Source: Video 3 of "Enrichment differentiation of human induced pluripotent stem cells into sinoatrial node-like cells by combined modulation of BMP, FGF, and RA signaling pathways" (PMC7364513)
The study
The authors differentiate human induced pluripotent stem cells into cardiomyocytes with the GiWi protocol (the GSK3 inhibitor CHIR99021, then the Wnt inhibitor IWP2). They test what adding BMP4, an FGF inhibitor (PD) and a retinoic acid inhibitor (BMS) on days 5 to 7 does to the type of cardiomyocyte formed.

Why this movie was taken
It is the GiWi control, without the three added compounds; a companion movie shows the treated group. Cells were observed under a microscope to assess automaticity (spontaneous activity). There is one panel, a round bright field of view on black, apparently transmitted light without a fluorescent marker. The paper does not explain the blue-violet streak at upper left. The culture day, magnification, frame interval and playback speed are not stated for this movie, and there is no clock or scale bar. About half of the 733 frames are duplicates.

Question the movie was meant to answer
Do the cells in this control culture show spontaneous contraction, and if so, where, how often and how regularly?

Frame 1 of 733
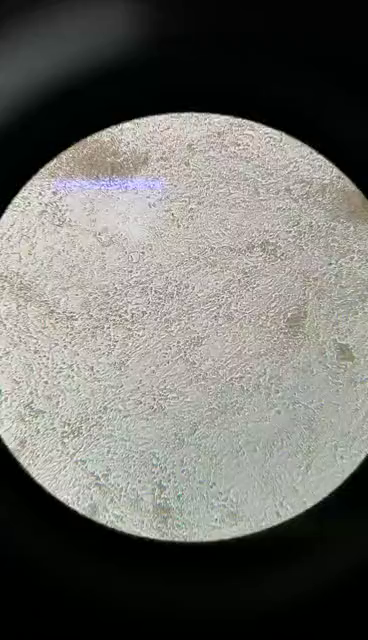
These human iPSC-derived cells have been steered toward heart muscle by switching Wnt signalling on with CHIR99021, which favours mesoderm, then off with IWP2, which favours cardiac fate. They have joined into a nearly continuous sheet: refractile cell borders pack most of the field, with elongated cells running in curved, locally parallel streams and a few darker patches where cells are probably piled up. The pale patch beside the streak is probably glare, since a similar one accompanies the streak in another movie of this study, so it says little about cell thickness. Without a marker, I cannot tell cardiomyocytes from the stromal-like cells that usually accompany them.

In other work, GiWi cultures yield mostly ventricular-like myocytes, yet these immature cells still beat unprompted. Pacemaker current through HCN channels and rhythmic calcium release from internal stores, extruded by the sodium-calcium exchanger, slowly depolarise the membrane to threshold; calcium entry then triggers further release and sarcomeres shorten. Gap junctions pass the impulse on, so a connected sheet can contract together while poorly coupled islands keep separate rhythms.

As the control without BMP4 or the FGF and retinoic acid inhibitors, this culture tests the baseline automaticity. One still frame cannot distinguish rest from contraction; brief, repeated tugging that relaxes to the same position would reveal beating.

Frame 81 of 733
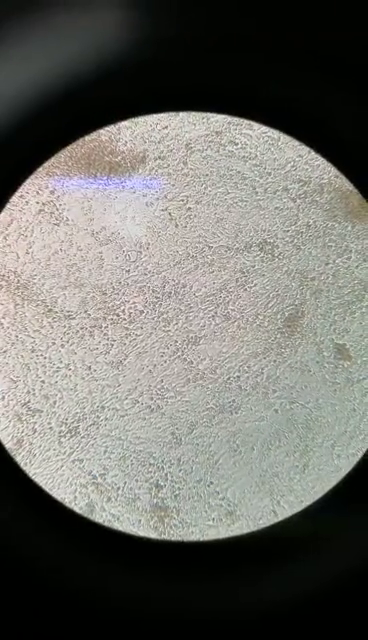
The sheet is beating spontaneously: coupled cells shorten and relax together four times in this interval, peaking near frames 9, 31, 53 and 75. At each beat, cells on both flanks of the small ring-like structure are drawn toward each other, closing their distance by about three per cent, and cells between the small dark clusters at the lower margin draw together by about two per cent. They then recoil to the same resting positions. The edge of the field does not follow this pulse, so camera movement cannot explain it.

Shifts are only a fraction of a cell length, as expected where myocytes are anchored to a stiff dish and to neighbours. Much of the field moves, but not all of it need be muscle: non-contracting cells are pulled along too.

The beats fall about 22 frames apart. If playback is near real time at 30 frames per second, a guess, that is about 80 per minute. Unprompted, repeated shortening with full relaxation shows that these control cells have assembled working sarcomeres and a pacemaking mechanism, although transmitted light cannot show which currents drive it.

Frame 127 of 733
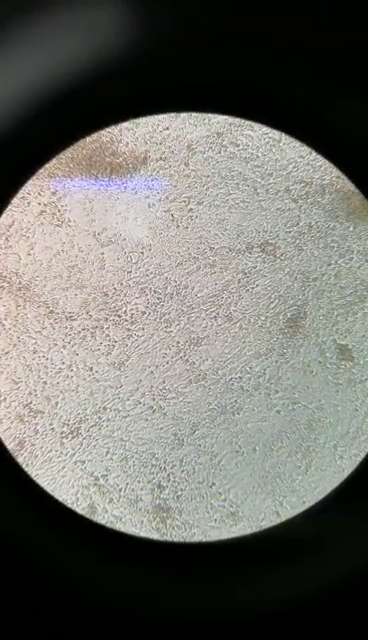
The sheet contracts once more, peaking near frame 103, and is relaxed again by the end. The pause before this beat is longer than before, about 28 frames against about 22, so the rhythm is not strictly even.

The cells move almost together: every region that can be followed reaches half of its shortening within about two frames. If playback is near real time, still a guess, this is well under a tenth of a second. A shared trigger passed through gap junctions would explain such synchrony better than independent islands keeping their own time. In other iPSC-derived myocyte sheets, paced excitation travels at roughly 0.2 metres per second (PMC7511828), probably too fast to resolve as a travelling wave here.

The tissue does not shorten everywhere. Across the field, the two small dense patches move apart by about two per cent at a beat and then return, so the cells between them are stretched. They are probably weaker, less contractile or simply outpulled by stronger neighbours.

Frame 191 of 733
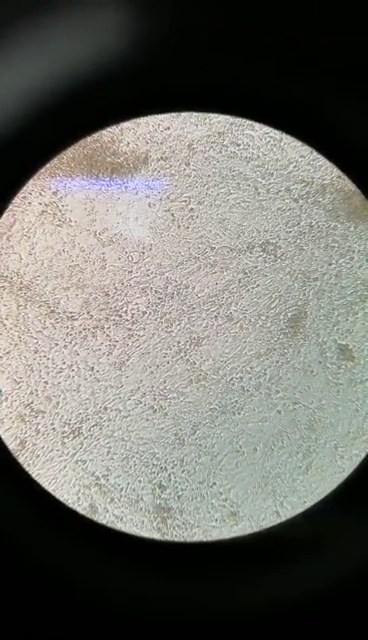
The sheet beats three more times, peaking near frames 133, 155 and 181. Cells again converge around the ring-like structure and between the clusters at the lower margin, the two dense patches across the field are pulled slightly apart, and all return to their places. The same regions move in the same directions each time, so one coupled unit probably drives the whole field rather than several foci in competition.

The timing is uneven: pauses of about 30, 22 and 26 frames follow one another. The contraction itself keeps nearly the same duration, so the variation lies in the rest between beats. This points to the time a pacemaking group needs to reach threshold, which can vary because local calcium releases and small membrane currents fluctuate and because the leading site can shift. The movie reports neither voltage nor calcium, so this remains a guess. An irregular recording or playback speed would also be expected to alter the apparent length of contractions, though dropped frames during a rest could add some unevenness.

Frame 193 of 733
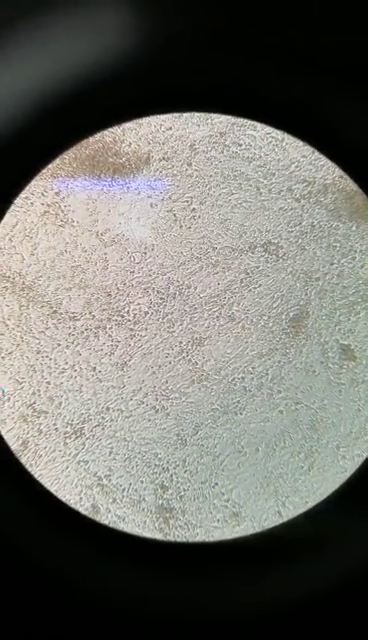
The sheet is at rest between beats: it relaxed from the contraction near frame 181 about ten frames ago. The ring-like structure and the dense patches jump sideways within these two frames, abruptly enough to resemble a twitch, but the edge of the illuminated field moves by nearly the same amount. Relative to that edge the cells scarcely shift, and none of the pattern that marks a beat appears: the cells flanking the ring do not converge and the two dense patches are not pulled apart. This is a camera jolt.

The quiet is mechanical rather than necessarily electrical. In other work, the membrane of such a myocyte drifts slowly toward threshold during this pause, through pacemaker current and sodium-calcium exchange, while the internal calcium store refills. Sarcomeres stay relaxed because cytosolic calcium is low. Transmitted light cannot show that drift.

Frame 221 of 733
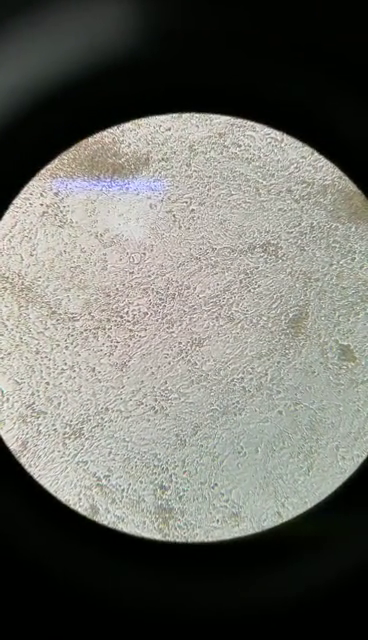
The sheet beats once, peaking near frame 205, and has relaxed by the end of the interval. Cells around the ring-like structure converge and then spread back, while those near the lower margin gather toward the small dark cluster and return.

The motion takes roughly five frames to reach its peak and seven or eight to relax. If playback is near real time at about 30 frames per second, still a guess, that is nearly two tenths of a second for shortening and about a quarter for relaxation. The slower return fits what is known from other work: calcium release through ryanodine receptors is fast, whereas relaxation must wait for SERCA to pump calcium back into the store and for the sodium-calcium exchanger to export the rest. Cross-bridges then let go, and the stretched neighbours and elastic attachments help pull the cells back.

The tissue returns to the same geometry, so each contraction is fully reversed before the next begins.

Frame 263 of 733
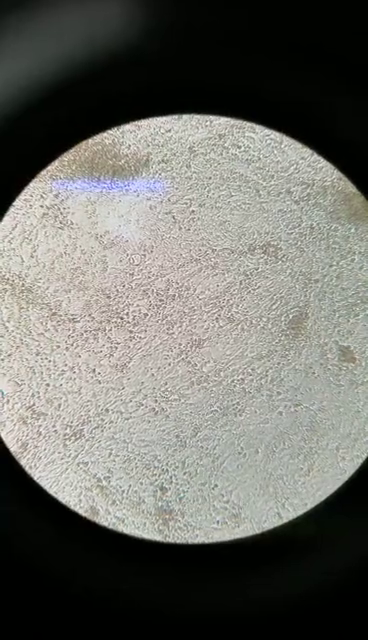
The sheet beats twice, peaking near frames 229 and 253, with about 24 frames between peaks, as in the preceding beat. Each time the cells to the inner side of the ring-like structure are drawn toward it by a fraction of a cell length, cells on its outer flank move the opposite way to meet them, and both then recoil.

Two opposed streams meeting in one area mark a zone where tissue truly shortens, unlike areas carried along in a single direction. One such zone surrounds the ring, and a second lies among the clusters at the lower margin. Between and beyond these zones, some tissue is stretched, notably between the two dense patches.

The zones of shortening are not necessarily the pacemaker. In other iPSC-derived myocyte sheets, excitation spread from one region while contraction began at several sites (PMC7511828), because local strength and stiffness decide where movement shows. Finding the site that fires first would need voltage or calcium imaging.

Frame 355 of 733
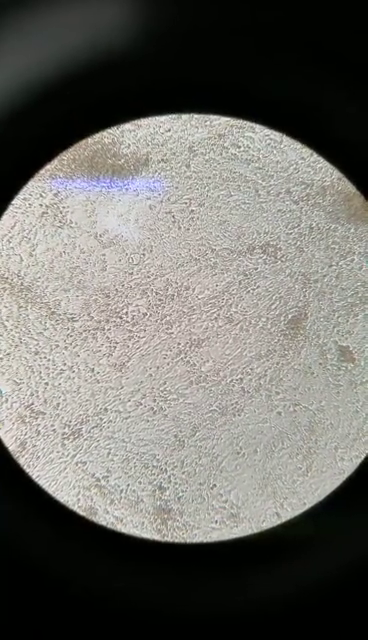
The sheet beats three times over this longer stretch, peaking near frames 277, 305 and 333, and is at rest at the end. The interval between peaks lengthens from about 24 frames to about 28 and then holds, so the rhythm is slowing slightly while becoming more even.

If playback is near real time at about 30 frames per second, still a guess, the rate falls from about 75 to about 64 per minute. The contraction keeps its duration, which puts the added time in the rest between beats. In other work, lengthening of this pause follows weaker pacemaker current, slower calcium cycling, or a resting membrane held further from threshold; here I cannot tell them apart.

The pattern of movement stays the same: cells converge on both sides of the ring-like structure and the dense patches across the field are tugged apart. The slower rate therefore does not bring in a visibly different contracting region.

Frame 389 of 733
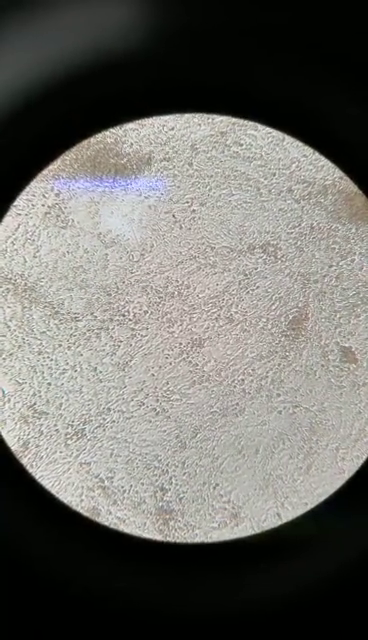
The sheet beats near frame 361, relaxes, and at the last frame is close to full contraction again. Compared with the resting state ten frames earlier, the ring-like structure and the cells to its inner side are displaced together toward the pale patch, cells farther across the field follow in that direction, and the distance between the two dense patches has widened slightly. Near the lower margin, the small dark clusters have moved toward one another.

The outer dense patch barely shifts sideways while the inner one is pulled away from it, so tissue between them bears the strain. A camera movement would carry both alike. This is how a sheet with unequal strength behaves: strongly shortening regions lengthen weaker ones, or ones made of non-contracting cells, because the outer attachments to the dish hold the whole length nearly constant.

The two peaks lie about 28 frames apart, matching the preceding intervals, so the rhythm is now steady.

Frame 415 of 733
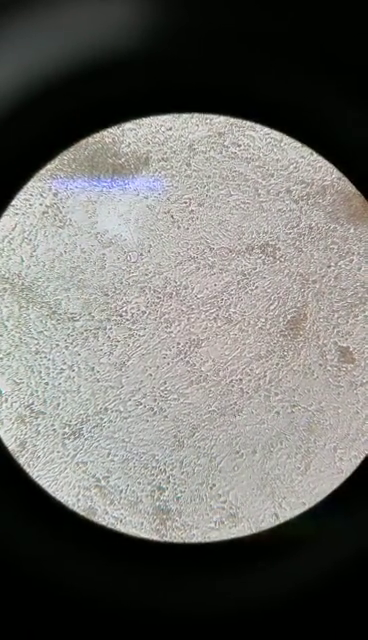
The sheet relaxes from the beat near frame 389, rests, and by the last frame is well into the next contraction, at roughly three quarters of its usual size. The cells beside the ring-like structure are again shifting toward it, and the two dense patches are being drawn apart, as at earlier beats.

Both end frames catch the sheet contracted, which hides the rest between them: comparing only those two would make the culture look almost still. The intervening frames show the full return to rest.

The recurrence without any stimulus fits the known immaturity of these cells. In other work, iPSC-derived myocytes have little of the inward-rectifier potassium current (IK1) that holds adult ventricular cells at a stable resting potential, so they fire spontaneously, and supplying that current can stop them (PMC6990378). Ventricular-like cells could therefore beat here without being true pacemaker cells. This movie does not show which type of myocyte leads.

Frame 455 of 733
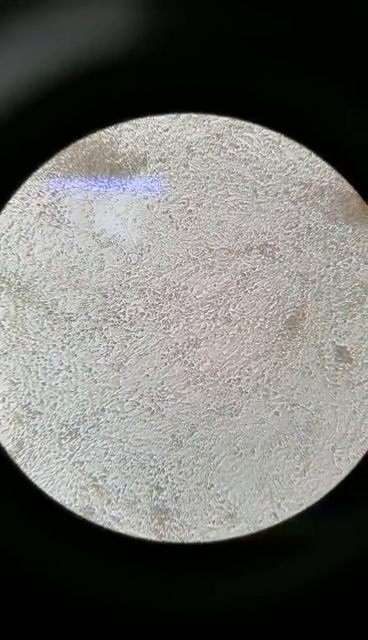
The sheet completes the contraction that peaks near frame 417, relaxes, beats again near frame 445, and is at rest at the end. The interval stays at about 28 frames, so the rhythm remains steady.

The distances involved are small. The cells that move most shift by less than one per cent of the width of the field, and the regions that shorten do so by only two or three per cent. An unloaded myocyte can shorten several times more; here the cells pull against a stiff dish, their neighbours and any non-contracting cells within the sheet. Immaturity probably contributes: in other work, iPSC-derived myocytes have sparse, poorly aligned sarcomeres and few or no T-tubules, so calcium release is less synchronous and force is low.

Small movement therefore does not mean weak pacemaking. The rhythm is clear at every beat even though the mechanical output is modest.

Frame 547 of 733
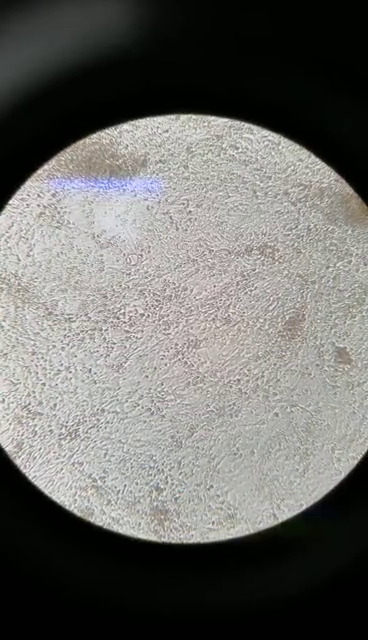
The sheet beats three times over this longer interval, peaking near frames 473, 501 and 531, and has relaxed by the end. The intervals are about 28 to 30 frames, so the rhythm is even but still lengthening slightly.

Each contraction again draws the cells around the ring-like structure together, gathers the clusters at the lower margin, and pulls the inner of the two dense patches away from the outer one. All return between beats. The constancy of this pattern suggests that the impulse reaches the same coupled network each time; dropped beats or a new independent focus would show as a missing or local movement, and neither appears.

Non-myocytes could still shape the rate. In other work, stromal cells joined to myocytes by gap junctions can draw off current from a pacemaking group and slow conduction. Their presence here is likely but unmarked, so whether they influence this culture is unknown.

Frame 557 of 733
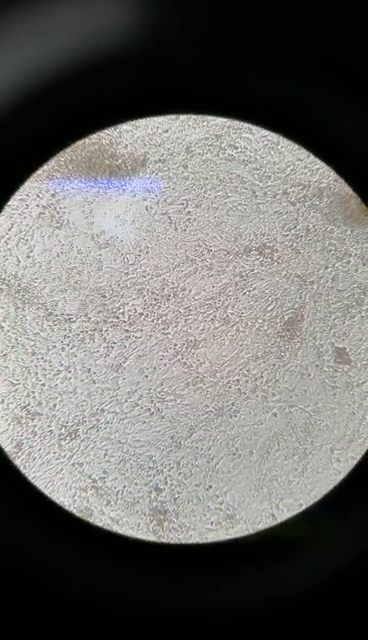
The sheet is at rest through most of this short interval, then starts to contract in its last few frames. By the end the shortening has reached roughly half its usual size: cells beside the ring-like structure are already moving toward it, and the inner dense patch begins to draw away from the outer one.

The onset comes after a long quiet phase, with no visible creep beforehand. That abruptness is what excitation-contraction coupling predicts: the slow drift toward threshold produces no force, but once an action potential opens L-type calcium channels, the calcium entering triggers release from the internal store and myosin can engage within hundredths of a second. The cells near the ring are among the first to be displaced, but cells elsewhere start within about two frames, too close together to name a leading site. Passive pulling would also spread the movement before a neighbour itself contracts.

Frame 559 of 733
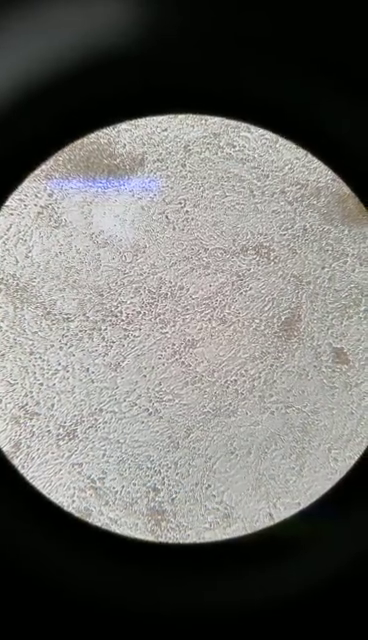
The sheet is in the rapid part of a contraction: within two frames it goes from about half to nearly full shortening. The cells beside the ring-like structure move further toward it, the two small clusters at the lower margin approach one another, and the inner dense patch is pulled away from the outer one, which hardly moves.

A camera jolt happens at the same moment, since the edge of the field also jumps, but it cannot account for these relative movements. Once the shared shift is set aside, neighbouring regions still move in different directions, which only deforming tissue can do.

If playback is near real time, still a guess, about half the shortening is completed in under a tenth of a second. Such speed fits a nearly synchronous rise in calcium across a coupled sheet; a slow wave or separate, unsynchronised islands would smear the upstroke out. Calcium itself is not recorded here.

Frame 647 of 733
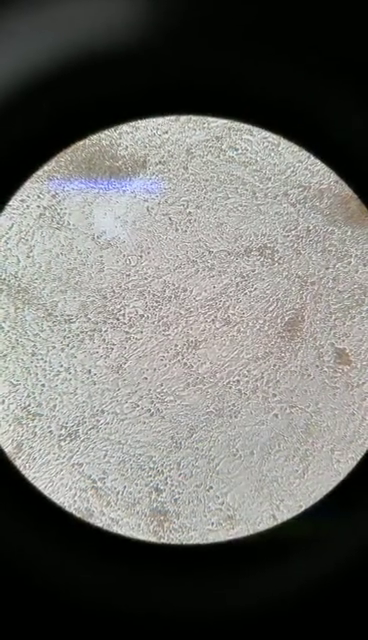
The sheet completes the beat peaking near frame 561, beats again near frames 591 and 625, and is at rest at the end. The intervals are about 30 and then 34 frames, so the rhythm is slowing further. The contraction itself still lasts the same number of frames, which argues against a mere change in playback speed: the rest between beats has lengthened.

If playback is near real time, still a guess, the rate is now around 55 to 60 per minute. Cooling on the microscope stage could explain it. In other work, one set of iPSC-derived myocytes beat 78 times a minute at 36 °C, 62 at 32 °C and 37 at 28 °C, stopping near 20 °C (PMC10098744). The temperature here is not stated, and a change of pH after leaving the incubator, light or ordinary variability could act in the same direction. The cells still converge on the same zones, so the slower beat uses the same network.

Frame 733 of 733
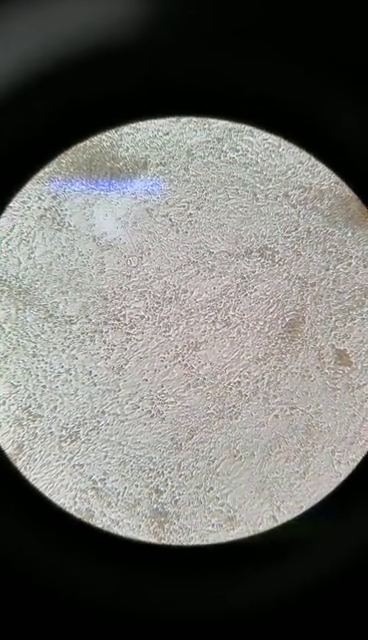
The sheet beats three more times, peaking near frames 657, 689 and 725, and is almost fully relaxed at the last frame. The intervals, about 32 to 36 frames, are the longest of the recording.

For the movie's question, these control cells do contract spontaneously. I count 27 beats over the record, seen across most of the field and almost in step. If playback is near real time at 30 frames per second, a guess, the average rate is about 65 per minute, slowing from about 73 in the first ten intervals to about 55 in the last six. Early beats are somewhat uneven; later ones are steadier but slow progressively, without a missed beat.

In other work, activating BMP and inhibiting FGF signalling favours sinoatrial-like cells (PMC8996538). This culture shows that automaticity does not require those additions: ordinary immature myocytes supply it. Beating alone therefore cannot identify pacemaker-like cells; action-potential shape, pacemaker current and markers such as SHOX2, TBX3 and NKX2-5 would be needed.

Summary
This control culture, guided toward heart muscle by switching Wnt signalling on and then off, is a nearly continuous sheet that beats unprompted. In other work, such cultures contain mainly ventricular-like myocytes whose automaticity comes from pacemaker current, rhythmic calcium release and a lack of stabilising IK1 (PMC6990378); calcium entry triggers shortening, and gap junctions spread the impulse. Only the shortening is visible here, since no marker, voltage or calcium signal is shown.

From frame 1 to frame 733 the sheet contracts 27 times and returns to nearly the same geometry after each beat. Cells converge around the ring-like structure, closing the distance across it by about three per cent, and draw together by about two per cent between the clusters at the lower margin. The two dense patches across the field are pulled apart by about two per cent, so tissue between them is stretched. Regions start within about two frames of one another, which suggests one coupled network. Some jumps, as at frames 191–193, are camera movement shared with the field edge; the jump at 557–559 coincides with a real upstroke.

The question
Yes, the cells contract spontaneously. Where: across most of the field, with the clearest shortening around the ring-like structure and near the lower margin. How often: every 27 to 28 frames on average, about 65 beats per minute if playback is near real time at 30 frames per second, a guess. How regularly: intervals range from about 22 to 36 frames, uneven at first, then steadier while lengthening, with no missed beat. Only every second frame was compared, so each interval is uncertain by a frame or two. The site that fires first and the type of myocyte cannot be read from movement. In the companion movie of the treated group, the sheet moves about every eight frames, more than three times as often if playback speeds match; one movie of each cannot establish the treatment's effect.

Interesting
1. The rest between beats lengthens by about a third, from about 24 frames over the first ten intervals to about 32 over the last six, while the contraction keeps its duration. I am confident of the change, but not of its cause. Cooling is a good candidate, since such cells slow steadily as temperature falls (PMC10098744). Repeating the recording at controlled 37 °C, with a stated frame rate, would test it.

2. Some regions shorten while others are stretched at the same moment. The stretched tissue could be non-myocytes, weaker myocytes or cells overpowered by stronger neighbours; I cannot rank these. Calcium imaging followed by troponin T and vimentin staining of the same field would show whether stretched cells fire.

3. Contractions seem about a tenth larger late in the movie, as the rate falls. A longer rest could let the calcium store refill; iPSC-derived myocytes have been reported to contract more weakly at faster rates (PMC7511828). The gain is small and focus drift could produce it, so I hold this loosely. Pacing at several rates with calcium and motion recorded together would settle it.

